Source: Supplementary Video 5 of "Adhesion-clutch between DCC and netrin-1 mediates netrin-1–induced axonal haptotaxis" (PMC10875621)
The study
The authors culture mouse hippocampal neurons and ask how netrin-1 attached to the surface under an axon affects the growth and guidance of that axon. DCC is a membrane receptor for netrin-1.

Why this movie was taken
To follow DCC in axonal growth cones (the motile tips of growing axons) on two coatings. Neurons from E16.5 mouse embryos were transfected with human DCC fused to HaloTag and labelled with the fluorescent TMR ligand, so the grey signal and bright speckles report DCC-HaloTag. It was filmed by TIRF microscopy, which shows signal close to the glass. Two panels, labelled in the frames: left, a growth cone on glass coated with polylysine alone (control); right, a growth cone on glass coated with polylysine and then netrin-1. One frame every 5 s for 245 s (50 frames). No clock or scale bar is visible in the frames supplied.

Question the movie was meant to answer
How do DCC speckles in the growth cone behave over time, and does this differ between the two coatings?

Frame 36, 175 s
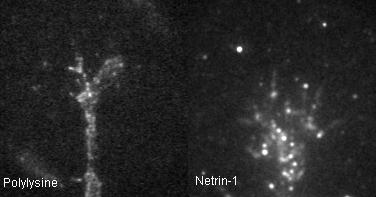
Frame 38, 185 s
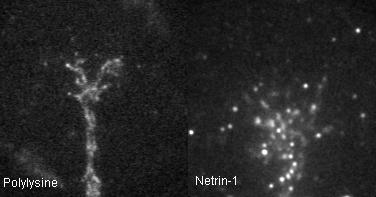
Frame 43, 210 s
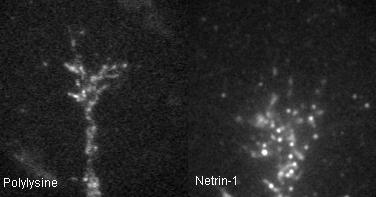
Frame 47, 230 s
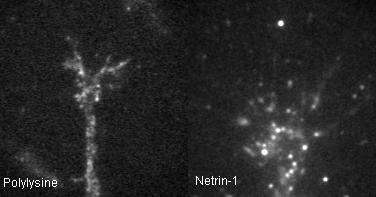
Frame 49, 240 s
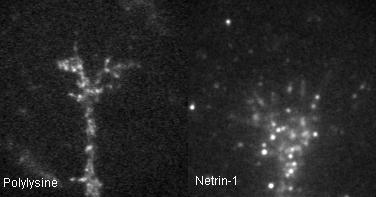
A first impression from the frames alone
A DCC adhesion-like site slips inward, then stops as it brightens. Seen: the outer punctum holds still to about 165 s, then lies a little farther inward in nearly every sampled frame (175, 180-195, 200, 210 s), by about one punctum width in total, while it dims. At 215-220 s it brightens sharply, stops moving inward and stays there with slight jitter to 245 s. The core sites do not make this move, so it is not stage drift. Established: in clutch models, a weakly engaged adhesion slips with rearward actin and stops when more receptor or linker is recruited. Inference: this may be one hold-slip-rehold cycle of a DCC clutch, with recruitment ending the slip. The notes treat the slide and the brightening separately; their order is the new point. It is a single event, and replacement by a closer cluster is possible.

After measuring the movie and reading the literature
Netrin receptor spot slips inward, then changes abruptly
In one growth cone, one bright spot of the netrin receptor DCC stayed put for about 50 s and then crept about 250 nm inward over 45 s, but the moment when it seemed to brighten and stop was also a sideways jump of about 100 nm, so it may be a different spot that took its place.

The idea that recruitment ends the slip is not supported. The tests it needs most (other cells, faster imaging, actin imaged with DCC, inhibition of coupling) cannot be run on these files, and those I could run mostly went against it. What remains is one event, in one punctum of one growth cone.

The movement is real. The punctum sits at the base of a filopodium on the right of the netrin-1 growth cone. It holds from 115 to about 165 s with about 0.2 px scatter, then moves about 4.3 px inward by 210 s after drift correction. That is about 250 nm at 0.3 um/min (scale), slower than the mean DCC slip of 1.63 um/min and than actin flow in Figure 4. Synthetic spots on this path were recovered well at three of four test sites. Dimming comes only after 190 s, and the landmarks do not dim. The filopodium fades over the same period, so its withdrawal may drive the slip; this is untested.

Between 210 and 215 s the spot nearly doubles in amplitude and inward motion ends. It also jumps sideways by about 100 nm, against 0.33 px (about 19 nm) for its other sideways steps. The jump survives every fit setting tried. A spot brightening where it was is rejected. A separate cluster replacing the first is my leading reading, but it is inferred. Two objects are not resolved, and an unchanged old spot beside a new one fits worse than a single moved spot. Residual light at the old site depends on the assumed spot width. Elsewhere, sudden dimming brings jumps as sudden brightening does (0.80 and 1.21 px, against 0.22 px when steady), so a jump alone does not show replacement. Sideways movement of the same cluster remains possible.

Recruitment fares poorly elsewhere too. Slip began near full brightness. Dimming at 235 s brought no net slip, although membrane overlaps the spot then. Among 45 tracks I found three other inward slide-and-stop windows, in two tracks; one brightened, mostly as a single-frame jump. Over 1,158 steps brightness did not predict movement. In its favour, such a rise is rare by chance (1.2% of 933 windows), and in this one track dimmer frames precede inward steps.

The source paper already reports repeated DCC grip and slip, and Figure 6A boxes this filopodium; I could not match its montage to this event. Arrest of sliding integrin adhesions by coupling paxillin is known. New here is only the abrupt change at one stop, whose order and cause a 5 s interval cannot settle.

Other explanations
1. The same cluster is displaced sideways as its brightness or height in the TIRF field changes, about 0.25. For: one round spot at 215 s. Against: no other sideways step of this size in the track. Not separable from replacement at 5 s.
2. Withdrawal of the filopodium over the punctum drives slip and dimming, with later brightness changes from membrane overlap, about 0.18 (compatible with the leading reading for the slip). For: filopodial signal mostly 25-70 at 115-185 s, 8-22 at 190-215 s, 62 at 235 s when the fit shifts outward. Against: the spot doubles at 215 s with filopodial signal only 18 and flat local background.
3. DCC recruited to the slipping cluster ends the slip (first reader), about 0.10. For: stop and brightening share one interval; a 1.7x rise is rare (1.2% of 933 windows); in this track dimmer frames precede inward steps (Spearman 0.55, n=26, overlap frames included). Against: in-place brightening rejected at 215 s; slip began near full brightness; dimming to 122 at 235 s brings no net slip; 2 of the 3 other inward stop windows show no brightening (0.81, 0.92; the third 1.93); over 1,158 steps amplitude does not predict step size (rho -0.02).
4. Drift, bleaching, clipping or tracking error creating the slide, below 0.02.
The punctum may also be a vesicle, endocytic pit or dye particle; its identity is untested. The off-cell spots used as landmarks did not slide (residual SD 0.09-0.12 px).

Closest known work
PMC10875621 (source, opened): nearest; same growth cone, repeated DCC grip and slip. Left as new: only the brightness and sideways jump at one stop, n=1. It cites Abe et al. 2018 and 2021 (L1 grip/slip) and Aratyn-Schaus and Gardel 2010 (frictional slip of integrin adhesions); not opened.
PMC8007706 (opened, passages): mutant beta3-integrin adhesions slide inward and coupling paxillin to them arrests sliding; the same idea as the first reader's, shown causally, in fibroblasts, with integrin rather than DCC.
PMC10733299 (opened, passages): single talin speckles are stationary, flowing or switching; different molecule and cell, no brightness-at-stop test in the passages read.
PMC4167701 (abstract opening only): filopodial integrin adhesions mature with local lamellipodium cycles.
PMC12533206 (searched for grip and frictional slip, no match).

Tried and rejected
Drift, bleaching and clipping as causes of the slide. General rules that dim puncta move more (rho -0.02 netrin-1, -0.01 polylysine) or that stopping brings brightening (1 of 3 inward windows). My first count of 5 comparison windows was wrong: 2 of them move away from the centre (cosine -0.67, -0.92), so only 3 count. Evidence I first used for merging and then withdrew: residual at the old site (depends on spot width), and the link between brightening and jumps (dimming also brings jumps). A two-component fit at 215 s lowers RSS from 10168 to 5868 but puts its weaker part beyond the new site, so it does not identify the old punctum. Matching the published montage failed. Tests that could not be run: other cells, imaging faster than 5 s, actin with DCC, inhibition of myosin II or DCC-actin coupling.

